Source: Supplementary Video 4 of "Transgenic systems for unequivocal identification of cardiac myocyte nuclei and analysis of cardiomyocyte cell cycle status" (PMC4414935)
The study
The authors make mice whose cardiomyocyte nuclei carry a red label, cross them with a cell cycle reporter line (CAG-eGFP-anillin), and use the double transgenic cells to test substances that may change cardiomyocyte cell cycle activity.

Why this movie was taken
It is part of the live video microscopy for the in vitro screening assay. In that assay, ventricles of 2-day-old double transgenic mice are dissociated, plated on fibronectin and transfected with miR-199 or a control miRNA; which of these applies to this movie is not stated. Red is H2B-mCherry, driven by the cardiomyocyte-specific αMHC promoter; it stays on the chromosomes throughout the cell cycle. Green is eGFP-anillin, seen in cells active in the cell cycle; its place in the cell changes with cell cycle stage. Single view with both colours overlaid, 32 frames. Frame interval, total duration and scale are not given.

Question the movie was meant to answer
What happens to the chromosomes and to the eGFP-anillin signal in a cycling cardiomyocyte over time, and what is the outcome for the cell and its nuclei?

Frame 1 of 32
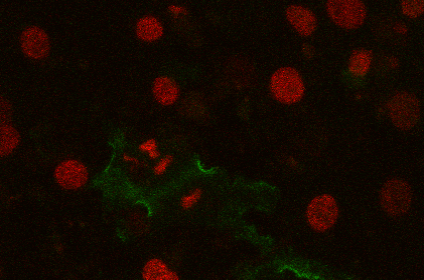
These are neonatal mouse cardiomyocytes, identified by H2B-mCherry, which labels the chromatin through every cell cycle stage. Around birth, these cells are leaving the cell cycle. Many copy their DNA and divide the nucleus but fail to divide the cell, becoming binucleated. Anillin helps separate these outcomes: in other dividing cells it is nuclear in interphase, spreads through the cytoplasm and cortex when the nuclear envelope breaks down, then scaffolds actin, myosin and septins in the contractile ring. The movie asks whether a cycling myocyte completes that ring and how its chromosomes are shared out.

Most cells here are in interphase, with smooth, round nuclei and little eGFP-anillin, so they are probably not cycling. One large, spread myocyte is already in mitosis. Its eGFP-anillin fills the cytoplasm, and its chromatin is condensed into compact masses. Two parallel bars look like separated anaphase plates, and bright anillin arcs on the cortex flank the gap between them, as expected of a furrow starting to ingress.

However, the same region holds a lobed mass and a fainter strip of condensed chromatin, and another anillin-rich edge lies nearby. This suggests a multipolar division, perhaps of a binucleated or polyploid myocyte, although an overlapping second mitotic cell is possible.

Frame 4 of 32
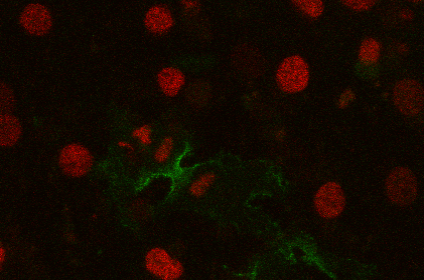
The myocyte is now in cytokinesis: its contractile ring has pulled the cortex inward from both flanks between the two chromatin bars, leaving only a narrow neck. The furrow tips come closer in every frame and nearly meet by frame 4, at less than a quarter of their frame 1 separation. Meanwhile eGFP-anillin thins from the surrounding cytoplasm and concentrates along the furrow, where in other cells it links actomyosin to the membrane after RhoA activation at the spindle midzone.

The bars move slightly apart, broaden and dim together, yet each keeps its total H2B-mCherry and the two totals match within about 15%. That fits two equal sister chromatin sets starting to decondense in telophase.

The lobed mass and thin strip stay compact, both on the same side of the furrow as one bar. The lobed mass draws away from that bar until frame 3, then slips partly back. No second furrow forms among them, and the anillin-rich edge beside them fades, so my multipolar reading is weaker, though not excluded. The lobed mass carries about 1.3 times the H2B-mCherry of either bar, too much for a few mis-segregated chromosomes, so a second or overlapping nucleus is likelier. The neck is still open, so regression into a binucleated cell remains possible.

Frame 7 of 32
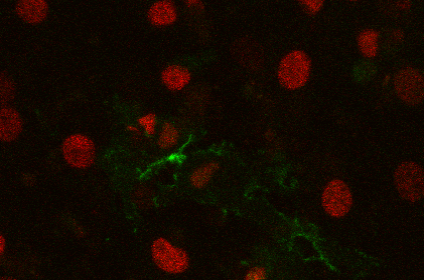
The contractile ring has closed as far as these frames can show, and the daughters are now joined at most by a thin bridge. The neck collapses to a single anillin-rich line by frame 5, and its eGFP-anillin then gathers into one compact, bright focus between the nuclei. This fits a midbody forming as the ring collapses onto the spindle midzone, though abscission cannot be judged from this signal.

The daughters seem to be spreading again: the gap on one flank of the furrow shrinks, and the edge facing it loses its smooth arc and becomes faint and ragged. Anillin persists along the other daughter's cortex, probably as leftover furrow scaffold. Both chromatin bars keep dimming and rounding into oval nuclei, so mitotic exit is proceeding in step. eGFP-anillin also starts to rise over both, and over the nucleus farther from the lobed mass it already stands above the cytoplasm around it, so nuclear re-import has probably begun.

The lobed mass and strip do not decondense with them. That weakens the idea that they are ordinary sister chromatin from this division; a dying or overlapping nucleus is plausible, though a defective extra chromatin set remains possible.

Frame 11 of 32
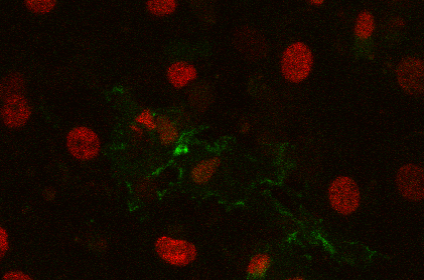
The two daughters are leaving mitosis as separate territories, held together at most by a midbody. The eGFP-anillin focus stays compact and bright between the nuclei, while the cortical band running from it shortens, breaks up and dims. This is what I would expect as RhoA activity falls and the furrow scaffold is dismantled, leaving anillin in the midbody. The nuclei stay at least as far apart as before, so the furrow shows no sign of regressing, though abscission remains unresolved.

Anillin also appears as short, shifting patches along the daughters' outer margins, probably marking cortex that is respreading and ruffling. Both daughter nuclei are oval, and eGFP-anillin is now about one and a half times as strong over each as in the cytoplasm just outside. Because it rises while H2B-mCherry falls slightly, re-import through a rebuilt nuclear envelope is well supported.

The lobed chromatin still has not decondensed. It becomes more ragged and now abuts one daughter nucleus, without visibly fusing, so its origin stays open.

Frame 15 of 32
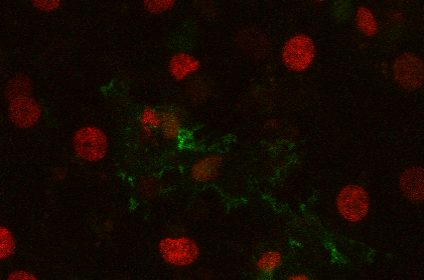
The two daughters are moving into interphase while the anillin scaffold between them changes shape more than amount. The eGFP-anillin focus goes from a pair of bright spots to a single spot by frame 14, then to a loose mesh beside one nucleus with no dominant spot. The total signal there hardly falls, so this is mainly rearrangement, not disassembly. Cortex folding around a midbody, a midbody turning, or a change of focal plane could each produce it, and part of the earlier focus was probably folded cortex.

Both nuclei now show more eGFP-anillin relative to H2B-mCherry, most clearly the one beside the lobed chromatin, which strengthens the case for nuclear re-import. The nuclei reach their greatest separation around frame 14, about a third farther apart than in frame 1, so there is no sign of the furrow regressing toward binucleation. Anillin patches keep shifting along the outer margins, probably with cortical ruffling.

The lobed chromatin stays condensed and fragmented against its neighbouring nucleus, without the nuclear anillin gain, so it still behaves unlike a recovering daughter nucleus.

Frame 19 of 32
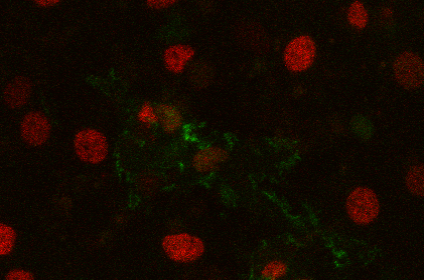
The two daughters hold their separation and continue returning to an interphase-like state. Their H2B-mCherry nuclei stay about the same distance apart, with diffuse chromatin and eGFP-anillin still overlapping it, so the furrow shows no sign of regressing toward binucleation. The anillin mesh between them regains bright clumps as it shrinks, losing about a fifth of its signal, so the scaffold is now slowly being lost. It may be cortex folded around a midbody remnant, and abscission remains unproven. Along the margins, anillin patches are remodelled, and one thin edge beyond the lobed chromatin advances outward, consistent with respreading.

The lobed chromatin's ragged tail fades from view, leaving one compact mass that is as bright as before. The tail may have left the focal plane, so this does not show degeneration, but a condensed mass this long after telophase is still unlike a recovering daughter.

Elsewhere, a nucleus with eGFP-anillin but no evident H2B-mCherry appears to travel between myocytes, probably a cycling non-myocyte, although different cells entering focus could explain its jump.

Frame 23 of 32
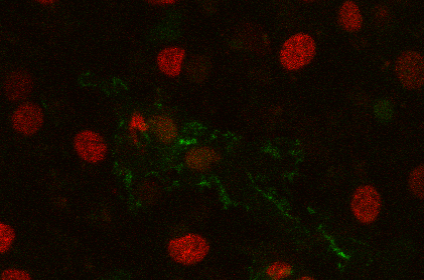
The two daughters are settling into interphase, but their nuclei are no longer holding apart: they draw about a sixth closer, mostly over frames 20 to 22. The nucleus beside the lobed chromatin moves most, so this probably reflects nuclear repositioning or cell respreading. Furrow regression is now less firmly excluded, although some eGFP-anillin still lies between the nuclei. Its bright loop flattens into a short bar and loses about a third of its signal, most of it as the approach begins. That could be folded cortex relaxing or a midbody remnant shrinking; it does not prove abscission.

The nucleus beside the lobed chromatin looks less rich in eGFP-anillin relative to H2B-mCherry. Early G1 degradation by APC/C, known from other cells, might contribute, but focus could too. Margin anillin sharpens into curved or linear edges, consistent with continuing cortical remodelling.

The lobed chromatin regains its ragged tail, so the tail had probably only left the focal plane. The mass shifts with its neighbouring nucleus, suggesting a shared cell or mechanical coupling. The anillin-positive, mCherry-negative nucleus moves gradually, supporting a migrating cycling non-myocyte.

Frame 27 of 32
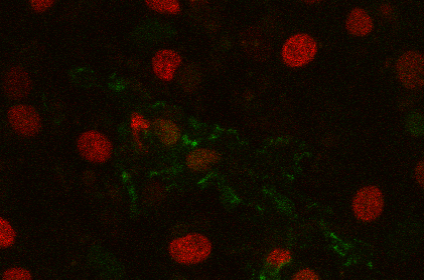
The daughters remain in a post-mitotic, spreading state, with no sign of a new division or of fusion of their nuclei. The nuclei edge only slightly closer, much more slowly than before, and are back at about their frame 1 spacing. This could be simple repositioning or the slow relaxation of a regressing furrow; spacing alone cannot separate them. The eGFP-anillin between them changes from a bar to a few clumps and loses more signal but stays in place. It could be a membrane fold between two cells or a midbody remnant in one.

Both nuclei keep eGFP-anillin over their diffuse H2B-mCherry, with no steady fall, so this interval does not support my suggestion of G1 degradation. Along the outer margin, a sharp anillin edge breaks into a broader patchy mesh, while another edge on the lobed-chromatin side becomes more linear. This suggests local actomyosin remodelling.

The lobed chromatin stays condensed and keeps its tail beside the same nucleus, still unlike a recovering nucleus. The mCherry-negative, anillin-positive nucleus reverses once before moving farther out, so its migration is not steady. At the field edge, anillin patches beside another myocyte nucleus become clearer, but their owner is uncertain.

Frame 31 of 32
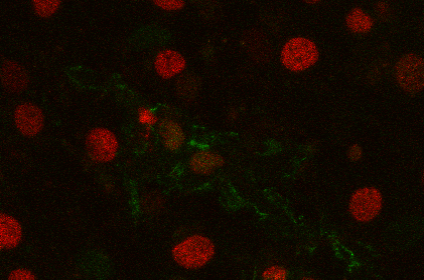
By the end of this interval, the myocyte's division has left two interphase-like nuclei within spread, anillin-edged territory. The daughter nuclei keep almost the same spacing while shifting together, so their earlier approach has nearly stopped, although spacing does not show where the membrane lies. The eGFP-anillin between them gathers from clumps into a short bar again, with little change in amount. It may mark cortex folding and unfolding around the old division site, but separate daughters still cannot be distinguished from a binucleated cell with retained furrow scaffold.

Both nuclei keep anillin over diffuse H2B-mCherry, so they have not visibly cleared it as expected in a sustained G1 or G0. Along the outer margin, the anillin arc breaks into a patch and faint mesh, consistent with cortical turnover.

The lobed chromatin stays condensed while its tail looks shorter and broken. The tail has faded and returned before, so focus is the simplest explanation. A neighbouring non-dividing myocyte's nucleus drifts steadily toward this region, suggesting local mechanical pulling or crawling.

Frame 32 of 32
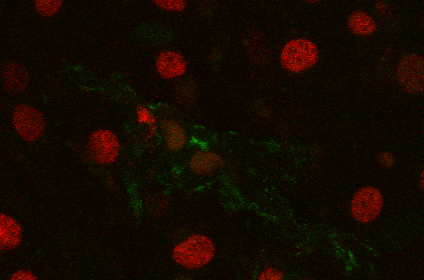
The movie ends with the chromatin of one myocyte partitioned into two nuclei after a furrow that closed to a narrow bridge, but with the cell's fate undecided. The two daughter nuclei keep their oval shape and diffuse H2B-mCherry, and the eGFP-anillin bar persists between them, displaced toward one flank. The nuclei lie slightly closer than a frame before, at the smallest spacing of the movie, so their approach may not be over. Two daughter cells pressed together and a binucleated cell with retained furrow scaffold both remain possible, because there is no membrane marker or visible abscission. Both nuclei still carry anillin, so neither has clearly left the cell cycle.

Along the outer margins, anillin patches soften and rearrange, consistent with continuing cortical turnover. The lobed chromatin stays condensed, with its tail again a continuous curve. It never decondenses like the daughter nuclei, and its origin remains unresolved.

A small, dim body carrying both signals shifts much farther than nearby myocyte nuclei, so it is probably a loose cell fragment or a motile cell.

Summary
Neonatal cardiomyocytes can copy and separate their chromosomes yet fail to divide the cell [PMC7237397]. H2B-mCherry follows the myocyte's chromatin, and eGFP-anillin follows the scaffold that organises the contractile ring. Only frame numbers are available as times.

At frame 1, one spread myocyte is already in anaphase, with two condensed chromatin plates of equal H2B-mCherry content and anillin-rich cortex curving inward from both flanks. The ring narrows the cell to a neck by frame 4 and to a single line by frame 5, and anillin gathers into a bright focus between the nuclei by frame 7, as expected when a ring collapses towards a midbody. The chromatin meanwhile decondenses into two oval nuclei.

Anillin begins to rise over both nuclei around frames 5 to 7 and then exceeds the cytoplasm beside them, probably by re-import. The nuclei move apart until about frame 14, a third beyond their frame 1 spacing. They draw closer again, mainly over frames 20 to 22 and slowly to frame 32. The scaffold between them keeps its amount to about frame 17, falls by more than half by frame 24, then persists as a short bar. One lobed chromatin mass stays condensed throughout. Most neighbouring myocytes remain in interphase.

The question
The movie answers this partly. It clearly shows chromosomes already separated at frame 1, shared about equally, and decondensing into two nuclei by frames 7 to 11. It also shows anillin moving from cytoplasm and cortex to the furrow, then a midbody-like focus (frames 1 to 7), and increasing over both nuclei (from frames 5 to 7 onward). Prophase and metaphase were not captured.

The cell's outcome is unresolved. The furrow closes to at most a bridge, but abscission is not visible, and the nuclei end slightly closer together than in frame 1. Late furrow regression into a binucleated cell is as plausible as two daughters pressed together.

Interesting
First, this cell falls between two others filmed in the study. In one, the nuclei keep separating after the furrow closes, ending about 1.7 times as far apart as in anaphase. In the other, no furrow forms and the nuclei halve their spacing within four frames to lie side by side. Here the furrow closes, and the approach comes late and is partial. Human hepatocytes can regress a fully ingressed furrow late, keeping anillin at the midbody but losing it from the membrane [PMC11090133]. Whether this myocyte does so is a guess. The remaining anillin is slightly off the line joining the nuclei at the end, but it was about as far off, on the other flank, at frame 5, so its position decides little. A membrane reporter, or photobleaching a cytoplasmic dye in one territory, would test continuity.

Second, the lobed chromatin never decondenses beside a recovering nucleus. It holds about 1.3 times the H2B-mCherry of either daughter plate in this optical section, so a few missegregated chromosomes are unlikely. It could be a dying nucleus, an overlapping cell or an extra chromatin set of a polyploid cell. Its persistence is certain, its origin is not. Filming from prophase in three dimensions, then staining for centromeres, lamin and cleaved caspase-3, would separate these.

Third, both nuclei keep anillin to frame 32, unlike most neighbouring myocyte nuclei. Daughter nuclei in the study's other two movies also keep some after mitosis, in one at about a quarter of the level before division. Dim residual anillin may therefore be usual here, from slow clearance by APC/C, and does not by itself show continued cycling. Longer filming and an EdU pulse after division would help.

